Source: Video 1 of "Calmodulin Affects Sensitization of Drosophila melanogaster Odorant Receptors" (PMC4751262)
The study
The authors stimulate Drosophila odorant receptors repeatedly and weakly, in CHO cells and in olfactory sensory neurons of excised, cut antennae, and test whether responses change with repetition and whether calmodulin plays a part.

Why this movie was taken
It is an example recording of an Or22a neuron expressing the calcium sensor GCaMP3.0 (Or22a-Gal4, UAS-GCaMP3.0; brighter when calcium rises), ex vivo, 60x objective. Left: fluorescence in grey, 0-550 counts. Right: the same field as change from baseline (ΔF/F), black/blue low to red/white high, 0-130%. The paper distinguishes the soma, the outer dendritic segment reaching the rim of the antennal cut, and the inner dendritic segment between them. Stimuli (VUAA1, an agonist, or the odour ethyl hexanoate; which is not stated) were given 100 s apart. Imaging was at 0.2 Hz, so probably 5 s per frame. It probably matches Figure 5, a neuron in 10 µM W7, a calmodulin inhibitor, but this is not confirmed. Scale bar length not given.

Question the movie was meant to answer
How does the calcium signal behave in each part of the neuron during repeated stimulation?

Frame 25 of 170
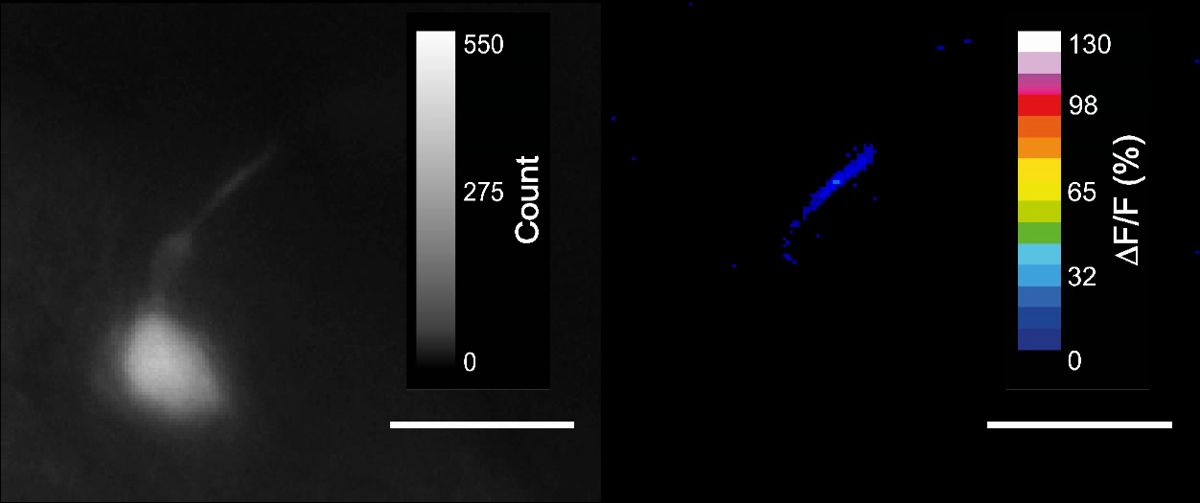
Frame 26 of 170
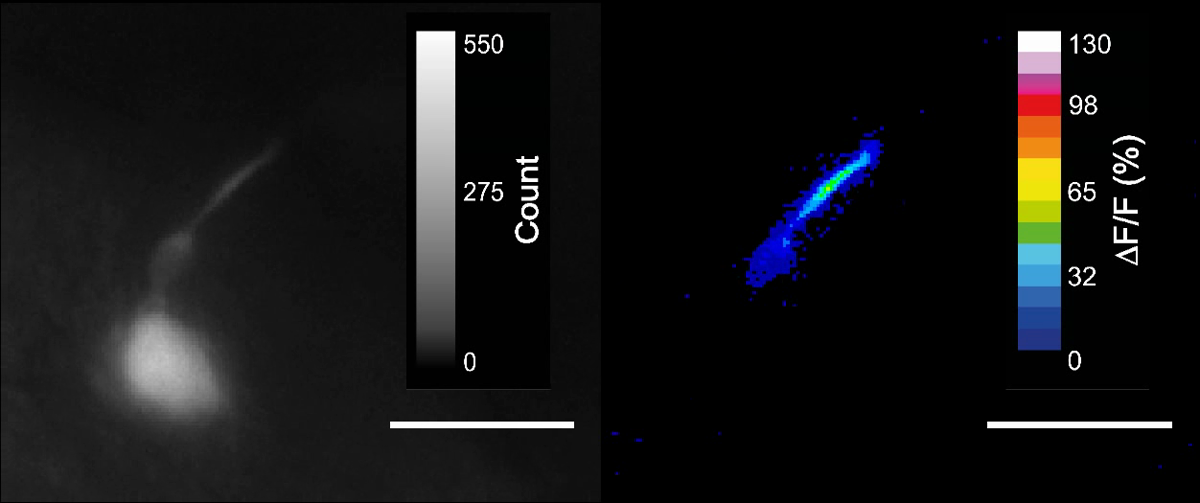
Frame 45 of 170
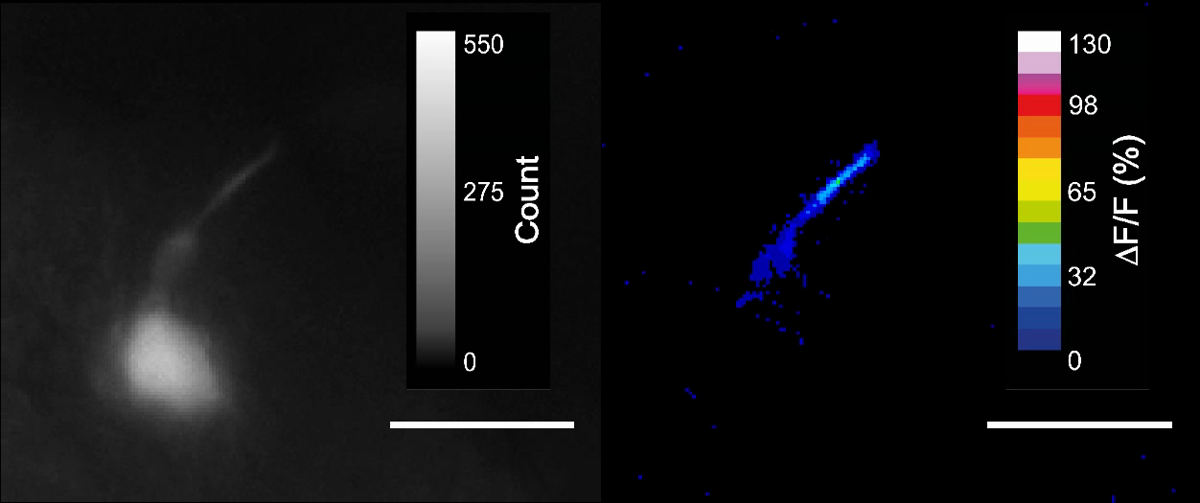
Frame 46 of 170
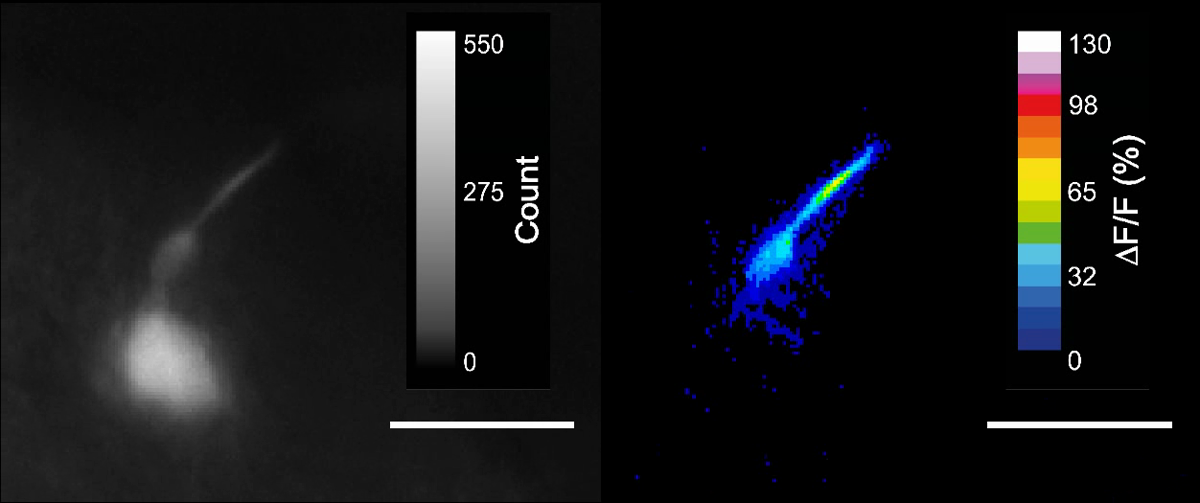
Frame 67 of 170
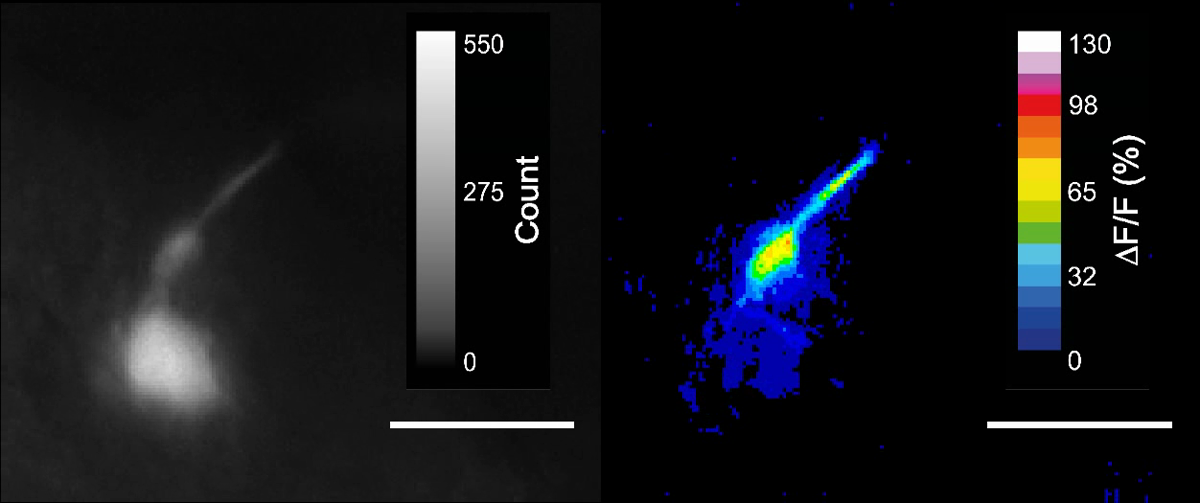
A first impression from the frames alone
The relation between compartments inverts: the ciliary step shrinks with each stimulus while the inner-dendritic step grows, then stays large. Seen: in the first response the cilium rises about 30-60% and the inner dendrite only about 20%. By the sixth, the cilium adds about 10 points above its standing level while the inner dendrite adds nearly 80. Frames 86-87 and 126-127 show the inner dendrite still jumping while the cilium gains nothing. Passive calcium spread would scale with the ciliary step and must also fill a thicker compartment, so it fits poorly. Inference: depolarisation from the cilium increasingly recruits an inner-dendritic source (voltage-gated entry, ER or mitochondrial release), perhaps primed by residual calcium. The dissociation itself is what the study set out to test and may already be reported. The less expected part is that the apparent inner/outer gain changes several-fold within one cell, and that the inner step levels off after about the fifth response. A compressed sensor in an already loaded cilium could exaggerate the inversion.

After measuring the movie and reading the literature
Odour-sensing tip tires while its base grows stronger
In one fly smell neuron given six weak odour stimuli with a calmodulin blocker present, the fluorescence jump in the sensory tip shrank each time while the jump just below it grew about threefold; the source paper already plots this for the same cell.

First, the limits. This is one cell and six stimuli. No pharmacology, voltage recording or low-affinity sensor is available, so the cause cannot be tested, and one sensor model could remove most of the effect at the level of calcium.

What is seen is clear. The paper's Figure 5 shows this very Or22a neuron, in the calmodulin inhibitor W7 and stimulated with ethyl hexanoate. With regions that follow the bending dendrite and local background removed, the ciliary step falls at 5 of 5 transitions (171 to 40% of F0). The inner-dendritic step rises at 4 of 5 (68 to 226, then 222%), and their ratio climbs from 0.40 to 5.6. It also climbs with a fixed region, without background subtraction, and under the alternative grey scaling. The claimed levelling rests on one pair of responses and vanishes under that scaling. The frames where the inner dendrite jumps alone mainly show a 5-10 s lag, present at 6 of 6 stimuli.

What it means is less sure. Linear spread of calcium from the cilium fails: fitted to this cell it predicts an inner step shrinking to 0.23 of its first value, against a 3.26-fold rise. Sensor compression is the serious rival. Under a common ceiling above the inner peak, the ratio still rises more than tenfold. But if the ciliary sensor is already about 20% occupied at rest, the ratio rises only about twofold, and at 25% it ends below its start. At some ceilings the ciliary calcium step does not shrink at all. Against a ceiling as the general cause, pooled W7 cilia fail to sensitise at about 17% ΔF/F while control cilia sensitise at about 48% (Figure 7). With VUAA1 and W7 the inner growth is only residual (Figure 6), so the inversion should not be generalised.

The best account remains the paper's: in W7 the cilium stops sensitising while another process amplifies the inner response, perhaps mitochondrial or ER release; Figure 8 itself marks that mechanism with a question mark. Later work implicates mitochondria, but auranofin abolished sensitisation in every compartment, so an inner source is not isolated. Voltage-gated entry is untested.

The finding is not new. Figure 5B plots the same opposite trends in the same cell, Figure 7 gives the pooled counterpart, and the text calls the outer behaviour adaptation. What I did not find there is a per-stimulus ratio or a caution about ciliary saturation. Priming by residual calcium is possible but confounded with stimulus number.

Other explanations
1. Ciliary sensor/calcium ceiling: about 60% likely to contribute to the ciliary shrinkage, about 20% to be the main cause of the inversion (raised from 10% after).
For: ciliary step against pre-level is linear (slope -0.62, r = -0.99, n = 6; inflated by the shared term) and peaks converge on 244%. Hill inversion: at a 260% ceiling ciliary calcium steps grow or stay level; at 300% they grow for n = 1, stay level through five stimuli for n = 2.1, and fall for n = 2.9; at 350% and n = 1 they grow until the sixth. With resting occupancy 0.20 in cilium and 0.05 in inner dendrite (assumed 12-fold sensor) the ratio rises only 2.2-2.5-fold; with 0.25 it ends below its start (0.2-0.7).
Against: with a common ceiling of 350-1200% the ratio still rises more than tenfold; with ciliary occupancy 0.03-0.10 it rises 9-19-fold; pooled cilia fail to sensitise at low ΔF/F.

2. Passive spread: linear form rejected in this cell (0.23 against 3.26). Spread from a ceiling-compressed cilium recovers part of the growth (260%, n = 1: 5.7 predicted, 18.9 observed; n = 2.9: 0.98 against 2.87). Buffer filling was not modelled. About 12%.

3. Voltage-gated entry instead of stores as the inner source: about 25%; not distinguishable here at 5 s sampling.

4. Bending/focus: about 3% as the whole cause.

5. Display scaling: about 2%.

Rivals overlap; 3 is a variant within the favoured explanation.

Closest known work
Nearest: PMC4751262 (source, opened). Same cell, same opposite trends, same store-release idea. Left over: only the per-stimulus ratio and the sensor-ceiling caution.
PMC11241008 (opened in part): Or22a compartments, paired stimuli, auranofin; all compartments sensitise in control, mitochondria implicated; no six-stimulus inversion in the passages read.
PMC8953358 (opened at keyword passages): disturbing mitochondrial calcium abolishes sensitisation; no within-cell ratio there.
PMC6038709 (opened at keyword passages): CALX in outer dendrites, relevant to ciliary clearance.
PMC7881240 (opened at keyword passages): Orco calmodulin-site mutant; no compartment inversion there.

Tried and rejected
First grey-bar linearisation included the bar's dark edge (discarded); corrected version kept only as a robustness check. ΔF/F from printed bar colours dropped because panel and bar colours differ. Bending as the cause: rejected. Frames 86-87 and 126-127 as proof of dissociation: replaced by a 1-2-frame lag at 6 of 6 stimuli. Linear passive spread: rejected. Sensor ceiling: not rejected; unequal resting occupancy could remove most of the inversion. My first draft overstated three points, now corrected: that a 300% ceiling gives level or growing ciliary steps (not for n = 2.9), how fast the inner signal decays, and how firmly a sensor explanation is excluded.

